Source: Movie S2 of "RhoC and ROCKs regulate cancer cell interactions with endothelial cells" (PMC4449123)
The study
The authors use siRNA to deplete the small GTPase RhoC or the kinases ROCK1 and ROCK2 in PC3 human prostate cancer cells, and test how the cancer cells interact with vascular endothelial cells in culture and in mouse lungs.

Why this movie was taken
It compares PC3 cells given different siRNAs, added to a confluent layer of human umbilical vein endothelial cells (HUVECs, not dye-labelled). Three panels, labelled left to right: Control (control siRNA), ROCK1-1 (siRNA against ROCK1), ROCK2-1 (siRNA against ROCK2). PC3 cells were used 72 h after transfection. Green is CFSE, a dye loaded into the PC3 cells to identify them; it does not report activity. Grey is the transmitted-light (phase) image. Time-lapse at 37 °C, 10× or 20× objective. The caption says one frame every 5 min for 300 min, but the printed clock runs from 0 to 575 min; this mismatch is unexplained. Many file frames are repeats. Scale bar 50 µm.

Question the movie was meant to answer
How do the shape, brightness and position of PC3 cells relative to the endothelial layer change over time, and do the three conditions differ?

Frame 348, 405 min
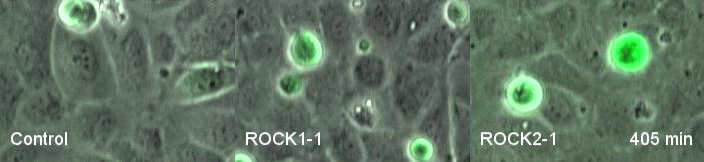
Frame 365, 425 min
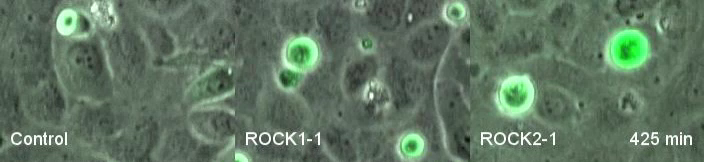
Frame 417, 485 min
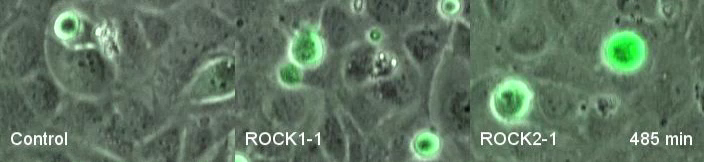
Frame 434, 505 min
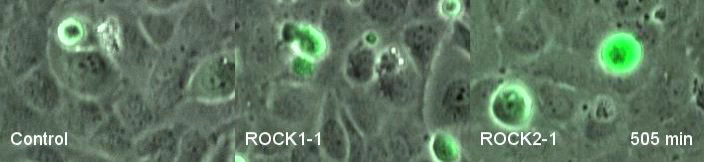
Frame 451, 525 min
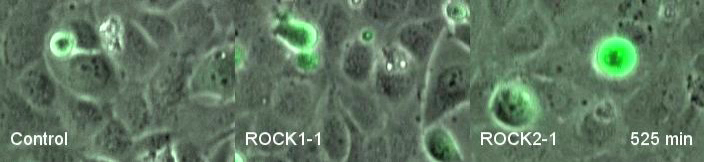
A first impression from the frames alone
The corpse starts travelling only when it loses refractility, as expected if engulfment and inward transport begin then. Seen: the bright lumpy remnant stays near one place from about 165 to 375 min. By 395 min it becomes dark granules with two bright specks, and it then shifts by roughly 50 µm over the next 180 clock minutes, ending beside or over a HUVEC nucleus that moves much less. By 545-575 min the dark granules are sparse while the two specks persist. Inference: loss of phase brightness could mark internalisation into a cell of similar refractive index rather than lysis, followed by transport toward the nucleus and digestion. That gives a delay of about four hours between death and uptake, with one event linking brightness and motion. Debris dragged on top of a moving endothelial cell is the main alternative, and hour-mark gaps make speeds unreliable.

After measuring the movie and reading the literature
Dead cell dims, then moves between its neighbours
One dead, probably endothelial, cell lost its brightness within one frame and then moved in between neighbouring nuclei, as if swallowed, but a second corpse travelled further while staying bright and a third lost its bright form without travelling on, so dimming does not explain movement in general.

The proposed link between dimming and travel fails as a rule: 1 of 3 corpses followed shows it. Whether that one corpse is inside a cell cannot be tested in these phase images.

What is seen: in the ROCK1 field an unlabelled flat cell, probably endothelial, breaks into granules at about 130 min on the printed clock and rounds up into a bright lumpy corpse. It stays bright until 390 min. In the next frame its mean excess over background falls from 54 to 35, and bright pixels fall from 335 to 249, then to 133 by 405 min. Field brightness does not change and this is not an hourly join. A ringed packet of dark granules remains, with two bright specks that stay 8-9.6 µm apart and rotate together.

The remnant then speeds up. Relative to local layer flow it moves 3-10 µm per printed hour before, and 16-22 µm in the fastest hours after, 33.5 µm in all; one tracker on both sides agrees. But it was not motionless before, and nearly half the later displacement falls at joins where all panels jump. Until 480 min it approaches the dark nucleus. After 485 min it sits against another nucleus and on net moves with it.

What speaks against: over 425-575 min the control corpse, still bright, travels 31 µm relative to its layer, more than the dim remnant's 21 µm. An automatic track gave it 20 µm, mostly at joins. In Movie S1 a corpse disperses at a join and then hardly travels.

For this corpse, late engulfment by a neighbouring HUVEC is my preferred reading, at about 50%. Secondary necrosis with passive carriage, about 35%, would give the same ring. The mechanism is inferred.

The paper does not discuss dead endothelial cells in these cultures, but Figure 2D pictures the sequence: bright at 180', ringed with two specks at 240', beside nuclei at 300'. Those panels match movie clock about 300, 395-400 and 485-490, so the printed clock runs about 1.6-fold against the figure and the delay may be nearer 160 than 265 min. Figures 1 and 5 add nothing.

Endothelial uptake of apoptotic material is established, and corpse gathering by flat cells has been filmed in astrocytes. What remains is one unlabelled, probable case of a known process. Membrane labels and an acid-sensitive dye would decide it.

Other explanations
1. Secondary necrosis: membrane failure or swelling drops refractility, and the debris is carried on or between moving HUVECs. About 35%. For: the pale ring with granules at 395 min also fits a swollen corpse; the S1 corpse disperses without onward travel; the bright control corpse shows that carriage alone can move debris 31 µm relative to the layer. Against: specks and granules stay together as one round, rotating packet for 180 printed minutes.
2. Corpse squeezed under or between cells without uptake. About 10%. For: it ends between nuclei. Against: it shifts between two nuclei and then keeps nearly constant net offset to one.
3. Layer drift, focus change or splice alone. About 5%. Against: brightness elsewhere is unchanged, and the remnant outruns local flow with joins removed (17.8 of 33.5 µm). Part of the travel is still join-related.

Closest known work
Nearest opened: PMC9127206, review: endothelial cells including HUVECs take up apoptotic bodies and reportedly digest them within hours. Same: cell type and process. Differs: added bodies, no sibling corpse followed, no optical change.
PMC3312890 (opened): astrocytes in time-lapse gather corpses toward the cell body, engulf them whole into vacuoles and store them. Same: flat non-professional cell, inward gathering, persistent remnants. Differs: astrocytes; gathering described before engulfment.
PMC6796833 (opened): live cells engulf dead peers, necroptotic more efficiently than apoptotic. Differs: cell lines, labelled cells.
PMC3485219 (opened): phagosomes with apoptotic particles in smooth-muscle cells reach lysosomes late. Differs: maturation markers, no whole corpse.
PMC5719076 (abstract only): large macrophage phagosomes move persistently to the nucleus.
PMC11024847 (abstract only): MerTK efferocytosis in aortic endothelial cells.
Left as new: only the timing of a one-step dimming in one unlabelled corpse, of unproven meaning.

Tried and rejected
Field-brightness test at the dimming step: no change elsewhere, so no display artefact. Flow-subtracted motion: drift explains only part; dense optical flow may underestimate layer motion, which would inflate all relative figures. Removing joins: nearly halves the displacement. Same tracker before and after: speed-up persists. Negative control, automatic: control corpse 19.8 µm relative in 430-575 min, 6.9 without joins, but disturbed by the adjoining PC3 cell. Negative control, hand-read positions in a matched window: bright control 30.9 µm against dim remnant 20.9 µm, so travel does not need dimming; the two trackers disagree on how much of the control's movement is at joins. Nuclear template tracks: usable, with weak matches (0.5-0.6) at some steps.

